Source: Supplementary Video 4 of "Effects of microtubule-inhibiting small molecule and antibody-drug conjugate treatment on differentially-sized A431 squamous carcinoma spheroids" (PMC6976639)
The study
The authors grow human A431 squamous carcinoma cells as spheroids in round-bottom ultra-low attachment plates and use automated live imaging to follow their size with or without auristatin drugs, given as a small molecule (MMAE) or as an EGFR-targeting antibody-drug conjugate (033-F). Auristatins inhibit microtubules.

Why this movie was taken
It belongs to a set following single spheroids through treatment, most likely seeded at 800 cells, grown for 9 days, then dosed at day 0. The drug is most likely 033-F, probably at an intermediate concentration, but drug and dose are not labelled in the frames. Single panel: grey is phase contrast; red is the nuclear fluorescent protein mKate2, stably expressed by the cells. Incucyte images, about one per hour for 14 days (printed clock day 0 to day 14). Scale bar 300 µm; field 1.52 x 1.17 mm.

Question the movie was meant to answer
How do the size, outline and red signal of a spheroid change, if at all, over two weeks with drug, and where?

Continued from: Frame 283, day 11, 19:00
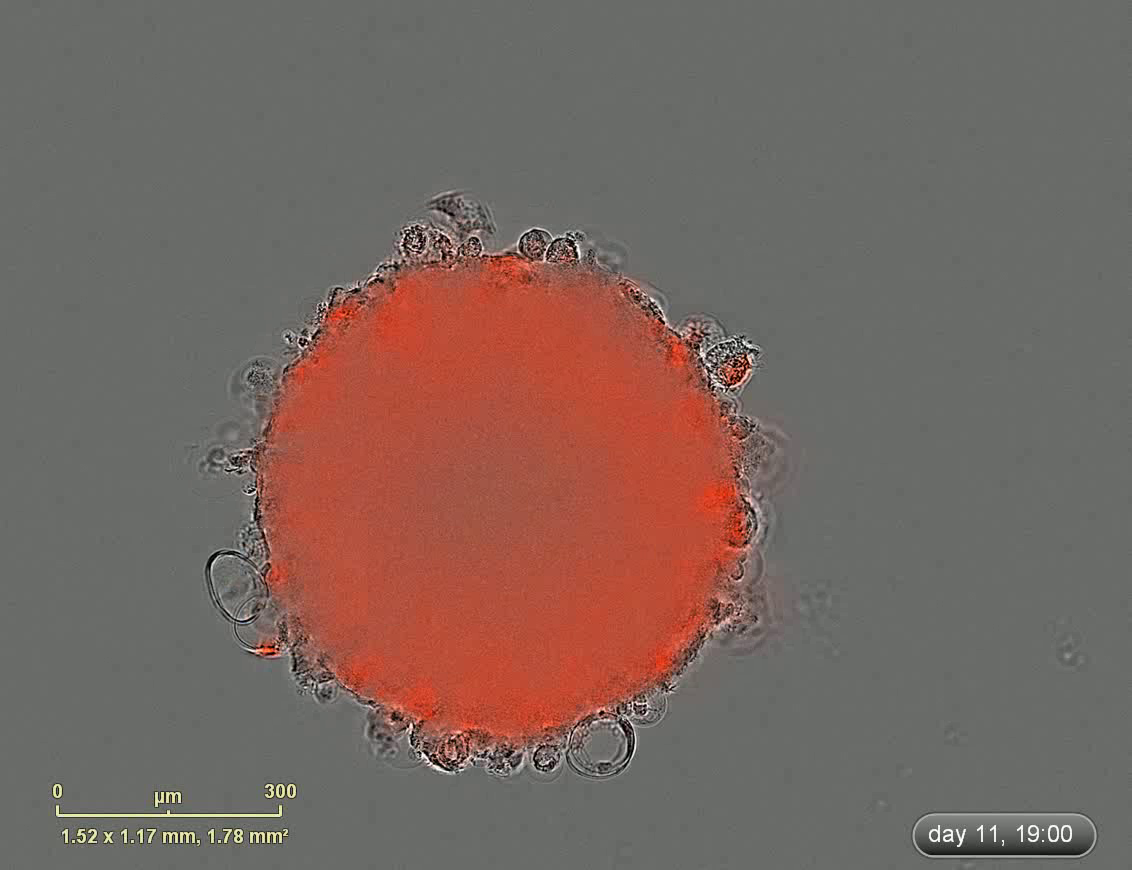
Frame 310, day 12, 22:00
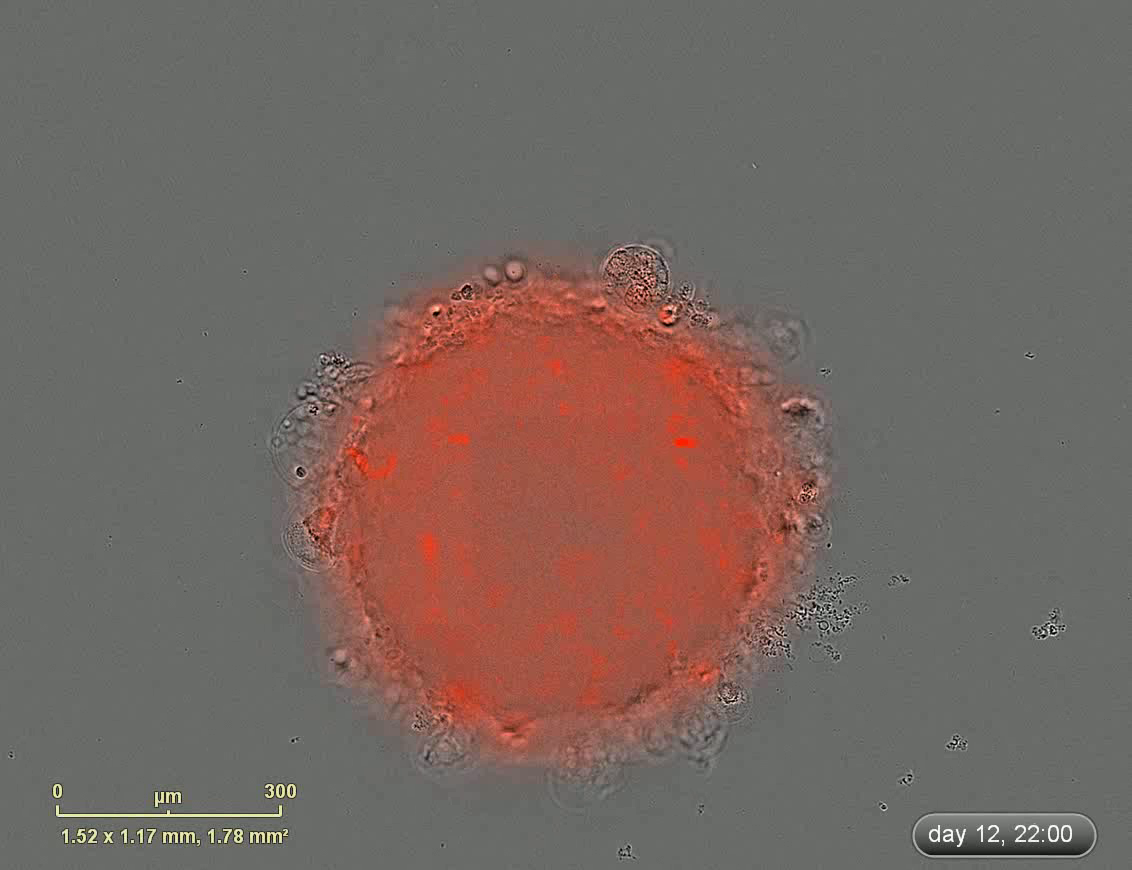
The spheroid keeps its cohesion while its rim goes on degenerating, and any further shrinkage is very slow. With the equator in focus its labelled body stays at 654-658 µm through day 12. The smaller sharp outline at 22:00 lies below the equator, so it is not sudden shrinkage. mKate2 in the shell still falls by about 12%, so reporter is being lost even while width holds. The tissue rolls on in bursts, by a little over 100° in all, including about 55° in the first five hours, so much apparent blister turnover is movement.

That lower focus exposes separate mKate2-positive bodies, some elongated to 40 µm and one curved, with weakly labelled tissue between them. Large or misshapen nuclei after mitotic slippage would fit, as would clustered nuclei or fragments. A 90 µm rounded body on the upper flank holds granular compartments with scattered mKate2, possibly a giant cell breaking down or several engulfed remnants. The debris clumps were already present out of focus, so they do not show new mass shedding.

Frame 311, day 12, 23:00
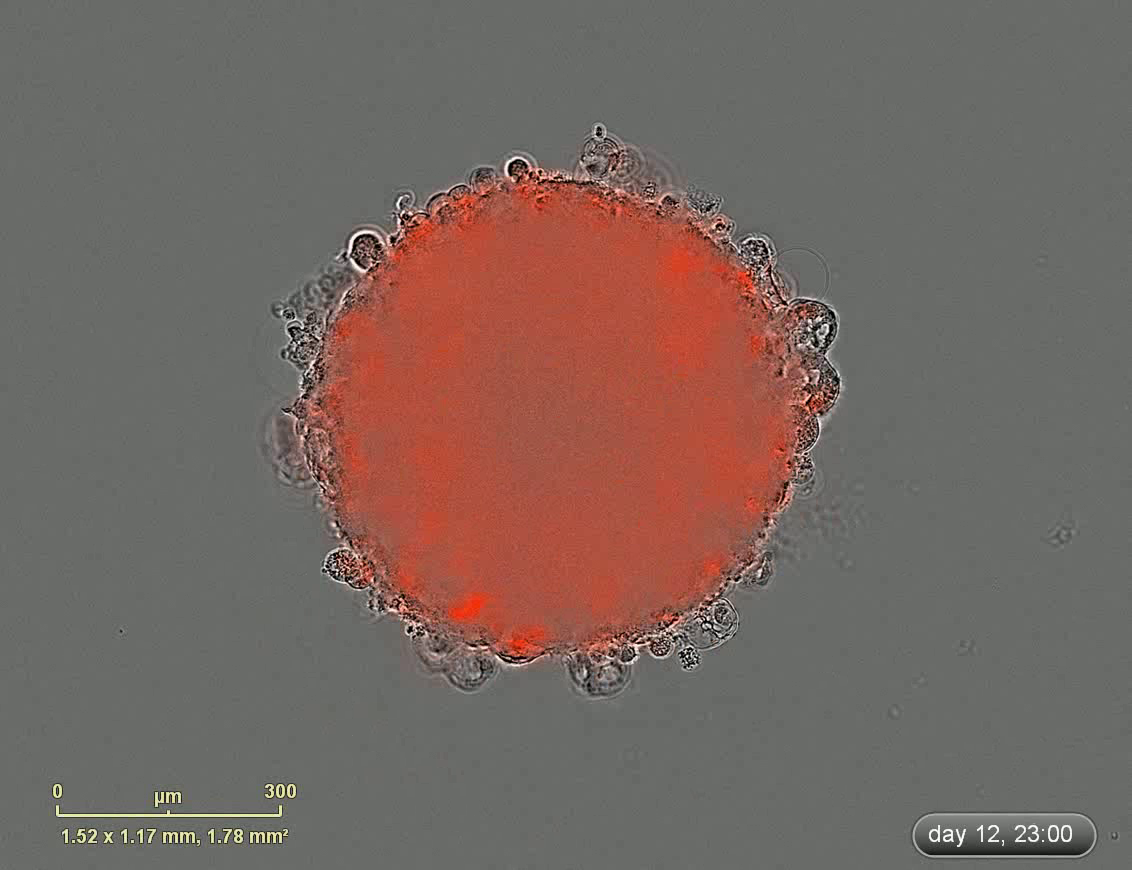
The spheroid did not measurably change in this hour. With focus back at its equator, the labelled body measures about 654 µm, the same as at day 12, 21:00, confirming that the smaller outline at 22:00 was a level below the equator.

The tissue and the debris both shift by about 125 µm, so the plate or stage moved. Once that is allowed for, swollen rim cells on the lower, lateral and upper flanks sit close to their previous positions, so little rolling occurred. The 90 µm granular body probably persists as a blurred, weakly mKate2-positive shape at the upper pole, below focus, rather than having ruptured.

Rounded, granular and ballooned cells still ring the margin, some with scattered mKate2. The separate mKate2 bodies seen lower down have blurred into a broad shell around the slightly weaker centre, which does not indicate nuclear loss.

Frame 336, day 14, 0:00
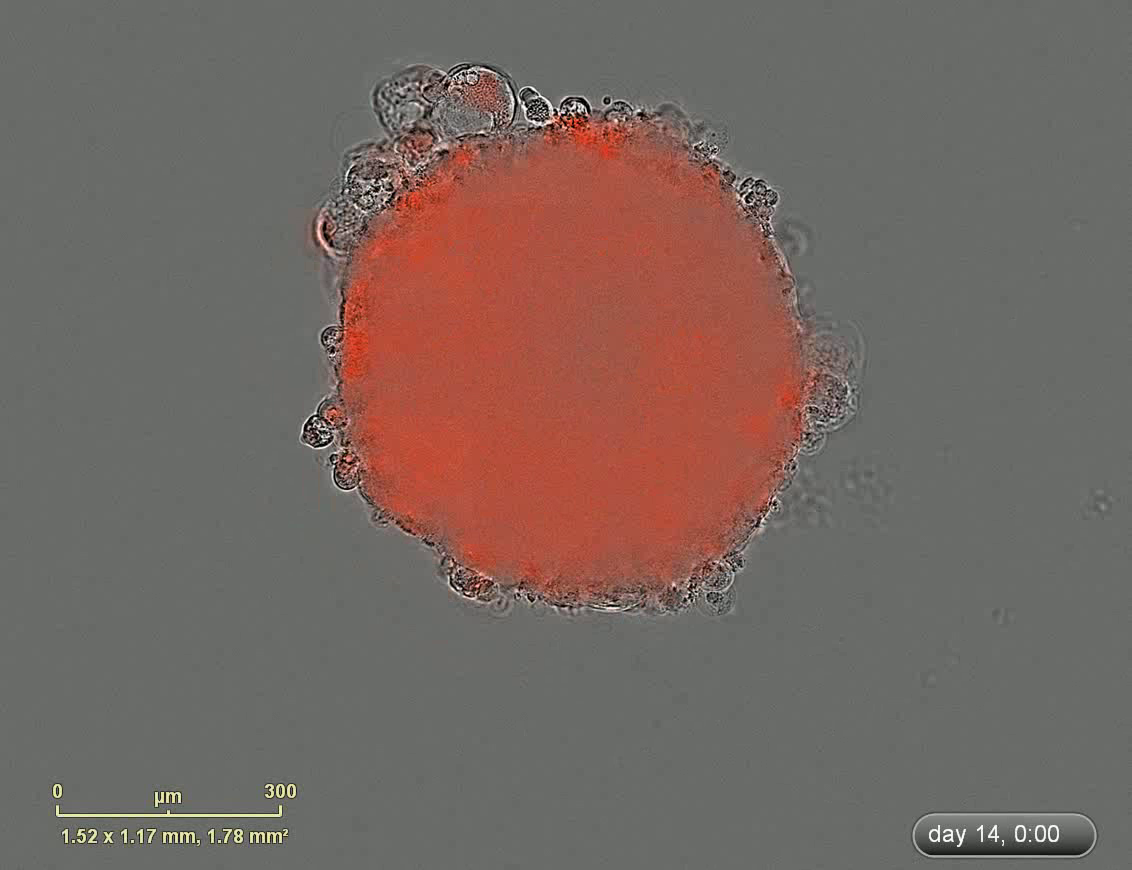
The spheroid ends two weeks of probable drug exposure cohesive and labelled, still losing surface cells slowly and with no regrowth evident. Its labelled body falls from about 654 to 640 µm, back to its width at dosing and, if spherical, about a quarter below its peak volume. It is about 3% longer one way than the other, much as at dosing. Swollen cells still ring it, so the outer contour overstates the labelled tissue left inside.

The tissue rolls on by about 65° to day 13, 8:00 and roughly 100° by the end. Swollen cells at the upper pole enlarge or spread into a cluster of blisters about 100 µm wide between 20:00 and 0:00. One holds granular mKate2-positive material beside a clear compartment, suggesting nuclear breakdown in a dying giant cell. The rim turns about 10-15° meanwhile, so some of this growth may be a changed view.

Lower focus at 3:00 resolves many separate mKate2-positive bodies, so labelled nuclei persist beneath the damaged rim. Quiescence or limited penetration could protect them, but their viability is untested. The core contrast is now faint because the shell has dimmed to about half its day 3 strength, not because the centre has recovered.

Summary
A431 cells hold together by adhesion as a non-attached tissue whose rim normally supplies growth while the poorly supplied interior stalls. At day 0 its labelled body measured about 640 µm, with nuclear mKate2 throughout. It widened to about 705-710 µm by day 1.5, while rim cells rounded up from about 6-9 hours, as expected if a microtubule inhibitor blocks mitosis, though early death could look similar. mKate2 weakened in the interior, leaving a labelled shell around a core of just over 400 µm.

Growth then stopped. The width stayed near 705-710 µm to day 4, while surface cells ballooned into clear or granular blisters from day 2, crowding the rim by day 4. A slow, steady loss followed: about 695 µm on day 6, 687 on day 8, 677 on day 10, 658 late on day 11 and 640 on day 14, with no regrowth evident. Shell mKate2 fell over the same period, to about half its day 3 strength. The tissue remained cohesive. Days 4-6 include short focus lapses and day 7 a long one (4:00-17:00), not collapse. The spheroid rolled about 60° on day 0, to and fro from late day 7, and about a full turn one way between late day 10 and day 13.

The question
The movie answers this partly. Labelled diameter rises about 11%, plateaus, then returns to its size at dosing, about a quarter below peak volume if spherical. The outline changes from smooth and nearly round to ringed by rounded, blistered cells, which keep the outer contour wide while the labelled body shrinks. mKate2 goes from near-uniform to shell-dominated, then the shell itself fades until the core hardly stands out. Visible injury concentrates in the outermost cells, but the fading reaches the shell beneath. Days 0, 3, 10 (1:00) and 14 show this best; days 4 (15:00) and 7 (17:00) show only that labelled tissue persists.

Two companion movies of the set bracket it. One spheroid keeps a mostly smooth edge, grows from about 600 to 850 µm by day 11-12 and holds its shell mKate2, yet develops the same dim core, so the core is not a drug effect by itself and general bleaching is unlikely. Another sheds a broad halo of debris while its labelled body shrinks from about 620 to 340 µm. This spheroid's stalled growth, blistering and shell fading are thus intermediate. Drug and dose are unlabelled in all of them, so attribution to the drug remains inferred. Widefield mKate2 cannot measure viability or resolve depth.

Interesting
1. Rim cells swell to 80-100 µm, and some enclose granular mKate2 beside a clear compartment (day 14). They may be giant cells dying after mitotic slippage, or cells that engulfed neighbours. Swelling is certain; its cause is not. Test with membrane and histone reporters, a membrane-impermeant dye and a caspase sensor, using light-sheet imaging.

2. Large, sometimes lobed mKate2 bodies recur within the shell (days 7-8 and 12). They could be polyploid nuclei that survived arrest, or overlapping neighbours. Moderate-to-low confidence. Test by cleared-tissue confocal imaging, DNA-content cytometry and regrowth after drug washout.

3. Total mKate2 falls by about half from day 2 to day 14 while labelled volume falls only about a quarter, and the core contrast fades because the shell dims. Nuclei deep to the blistered rim may be dying or switching off the reporter, so injury may reach deeper than the outline shows. In A431 xenografts an EGFR antibody penetrated fully with enough dose and time [PMC3499177], so a protected interior should not be assumed. The fading is clear in sharp frames; its meaning is uncertain. Test with Ki-67, cleaved caspase-3, pimonidazole and drug-antibody staining on sections, beside untreated spheroids.

